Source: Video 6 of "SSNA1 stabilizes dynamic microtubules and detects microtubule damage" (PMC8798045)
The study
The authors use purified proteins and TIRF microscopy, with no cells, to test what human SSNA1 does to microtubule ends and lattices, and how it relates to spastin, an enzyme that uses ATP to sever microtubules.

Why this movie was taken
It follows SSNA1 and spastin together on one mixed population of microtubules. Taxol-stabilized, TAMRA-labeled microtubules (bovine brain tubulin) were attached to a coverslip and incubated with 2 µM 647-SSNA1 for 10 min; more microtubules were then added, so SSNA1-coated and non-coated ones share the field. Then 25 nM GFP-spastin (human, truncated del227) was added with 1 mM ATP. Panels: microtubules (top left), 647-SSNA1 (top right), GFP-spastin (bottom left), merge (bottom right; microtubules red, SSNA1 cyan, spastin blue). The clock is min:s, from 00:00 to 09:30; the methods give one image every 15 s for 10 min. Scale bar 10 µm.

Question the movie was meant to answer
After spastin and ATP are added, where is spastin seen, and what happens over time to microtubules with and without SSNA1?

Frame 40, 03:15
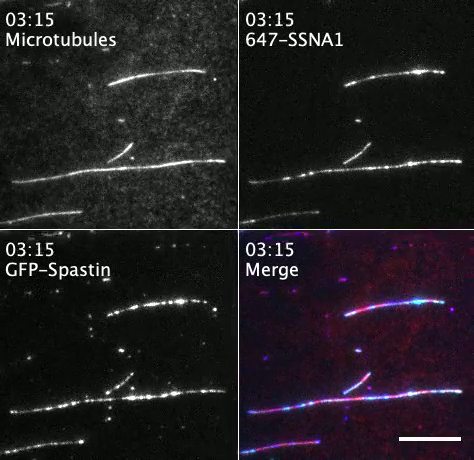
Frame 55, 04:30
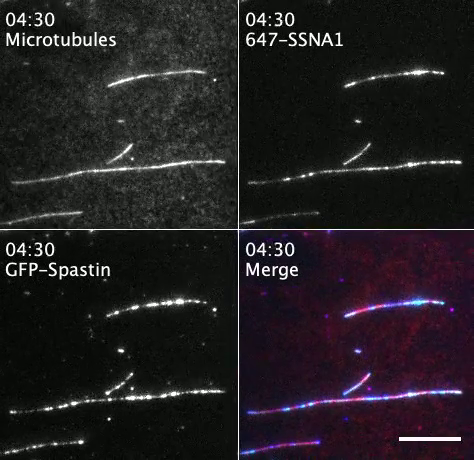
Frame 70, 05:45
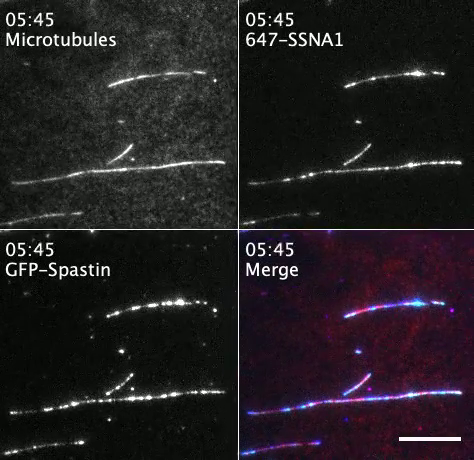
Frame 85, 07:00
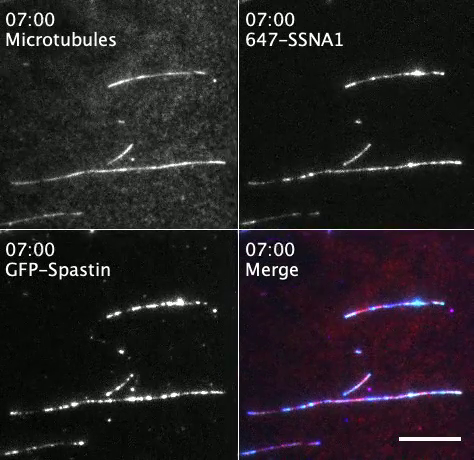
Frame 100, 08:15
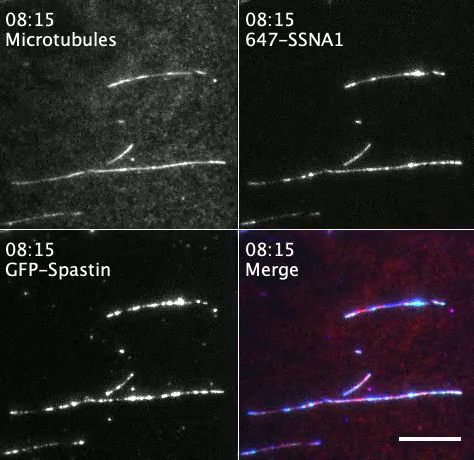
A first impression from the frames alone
Local SSNA1 density, not local spastin density, predicts where coated lattice is lost. In the frames, tubulin fades first and most where the coat is thin. The curved filament is cut at a coat dip just beside its brightest SSNA1 and spastin cluster, and the thinly coated lower-left filament is cut at about the same time. Stretches dense in both proteins last longest. On bare filaments the relation looks different, because the lower steep one breaks close to an early spastin cluster. Spastin is established to sever by pulling on tubulin tails. I infer that spastin held on an SSNA1-dense patch may be unproductive, and that the edges of such patches are weak points. With only four coated filaments, this is a pattern and not yet a rule.

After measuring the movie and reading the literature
Thinner SSNA1 coating, more microtubule loss, weakly shown
On four of four coated microtubules the stretches with less of the protective protein SSNA1 tended to lose more tubulin to spastin, but the trend stood out from chance on only two of the four, spastin itself was not cleanly ruled out as a predictor, and the one other movie that could test it did not repeat it.

First, what is missing or went against the claim. The decisive test needs many filaments; this movie has four coated ones in one field. The one other movie that can be tested did not repeat the pattern: in Video 5 only one of four coated filaments has the right sign, and the one cut passes through a stretch rich in SSNA1 and tubulin, perhaps an overlapping fragment. That movie uses another lattice, another spastin and free SSNA1. The idea that patch edges are weak points found no support.

What is seen. I straightened the filaments, corrected drift, and compared SSNA1 and spastin in the first 45 s with tubulin left at the end. Stretches with more SSNA1 kept more tubulin on 4 of 4 filaments in sign, and above chance on 2 of 4, the lower-left and the long one. Pooled over 65 stretches, SSNA1 predicts retention (0.50, p 0.001) and spastin adds nothing (-0.05, p 0.73), also after allowing for starting tubulin. Without the long filament the SSNA1 effect is not significant.

'Not spastin' is weaker than it sounds. The proteins lie together. On the curved filament, the first reader's main example, spastin predicts retention better than SSNA1, and in unsaturated stretches later spastin does at least as well. What can be said is that coated stretches with more spastin do not lose more on three of four filaments; on bare filaments more spastin goes with faster loss on 4 of 5, by a similar but untested measure.

All 7 gaps lie below median coat, but 3 of 7 are practically at the median, including both on the curved filament. There the filament thins at a dip beside its brightest cluster; the cluster's shoulder is then lost within 15 s and loss stops at the cluster. That is one event.

What is untested. Cause is inferred. SSNA1 prefers dim, damaged lattice, so lattice state could produce part of the pattern. Nothing here shows that spastin on dense coat is unproductive. The images are compressed and partly saturated.

The source paper reports protection by whole filaments. It does not analyse position, its coated kymograph shows a gap on or beside an SSNA1 stripe, and its statement that no coated filament was severed conflicts with Video 5. The nearest paper I opened shows tau envelopes lost mainly from their boundaries under katanin. What remains new is a comparison of two proteins along four filaments. The paper's 66 coated filaments could test it.

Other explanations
(1) Lattice state: SSNA1 prefers dim, damaged lattice, and dim stretches have less to lose or show regression or axial shift. For: starting tubulin predicts loss independently; tubulin rises above its start in a few patches. Against: SSNA1 survives its inclusion, and on the long filament SSNA1 and starting tubulin correlate positively. About 20%.
(2) Chance and pseudo-replication, four filaments in one field. For: 2 of 4 above chance, no repeat. About 15%.
(3) Display effects (saturation, height in the TIRF field, bleaching, bleed-through). For: tubulin peaks saturated at 15-18% of positions on three filaments early on; some late spastin dots have tubulin signal below them, not excluding bleed-through or residues. Against: the lower-left filament is unsaturated, and a 234-level spastin dot gives -2 in tubulin. About 10%.
(4) Patch edges as weak points: the gradient test came out against it, with blur limiting the test. About 5%.

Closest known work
PMC13128492 (opened; 2026) is nearest: tau envelopes on taxol microtubules protect against katanin; covered stretches are lost mainly from their boundaries with occasional cuts inside, more when envelope integrity is lower at similar tau density. Same: patchy protection, with loss at the edges of protected stretches. Different: tau and katanin. Left as new: only the within-filament comparison of SSNA1 against spastin as predictors, on four filaments. It cites two earlier papers for tau envelopes against katanin and spastin; the source names Siahaan 2019 and Tan 2019 for tau condensates. My searches did not find them and they were not read, so they may hold a closer precedent.
PMC8798045 (source, opened): whole-filament protection although spastin binds.
PMC11722292 (opened by keyword): SSNA-1 structure; the passages returned contain no severing assay.
PMC4229207 (search summary only): SSNA1-spastin interaction in cells.

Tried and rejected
Came out against: patch edge as a predictor; repeat in Video 5; SSNA1 effect without the long filament (p 0.21); SSNA1 over spastin on the curved filament.
Could not be run: many filaments and fields with filament as random effect; local rate model; no-spastin bleaching and AMPPNP controls (no such movie given); a formal coated-bare contrast; unsaturated raw data.
Corrected: SSNA1 panel offset 240 px to 237.
Spastin at 1-5 min in place of 0-45 s: no added effect in the joint model (0.01, p 0.94), although alone it matches or exceeds SSNA1 in some subsets.
SSNA1 moving into the cluster after the cut: sum 3211, 2893, 3125, with saturation, no conclusion.
Not measured: whether SSNA1 falls before tubulin at the Video 5 cut.

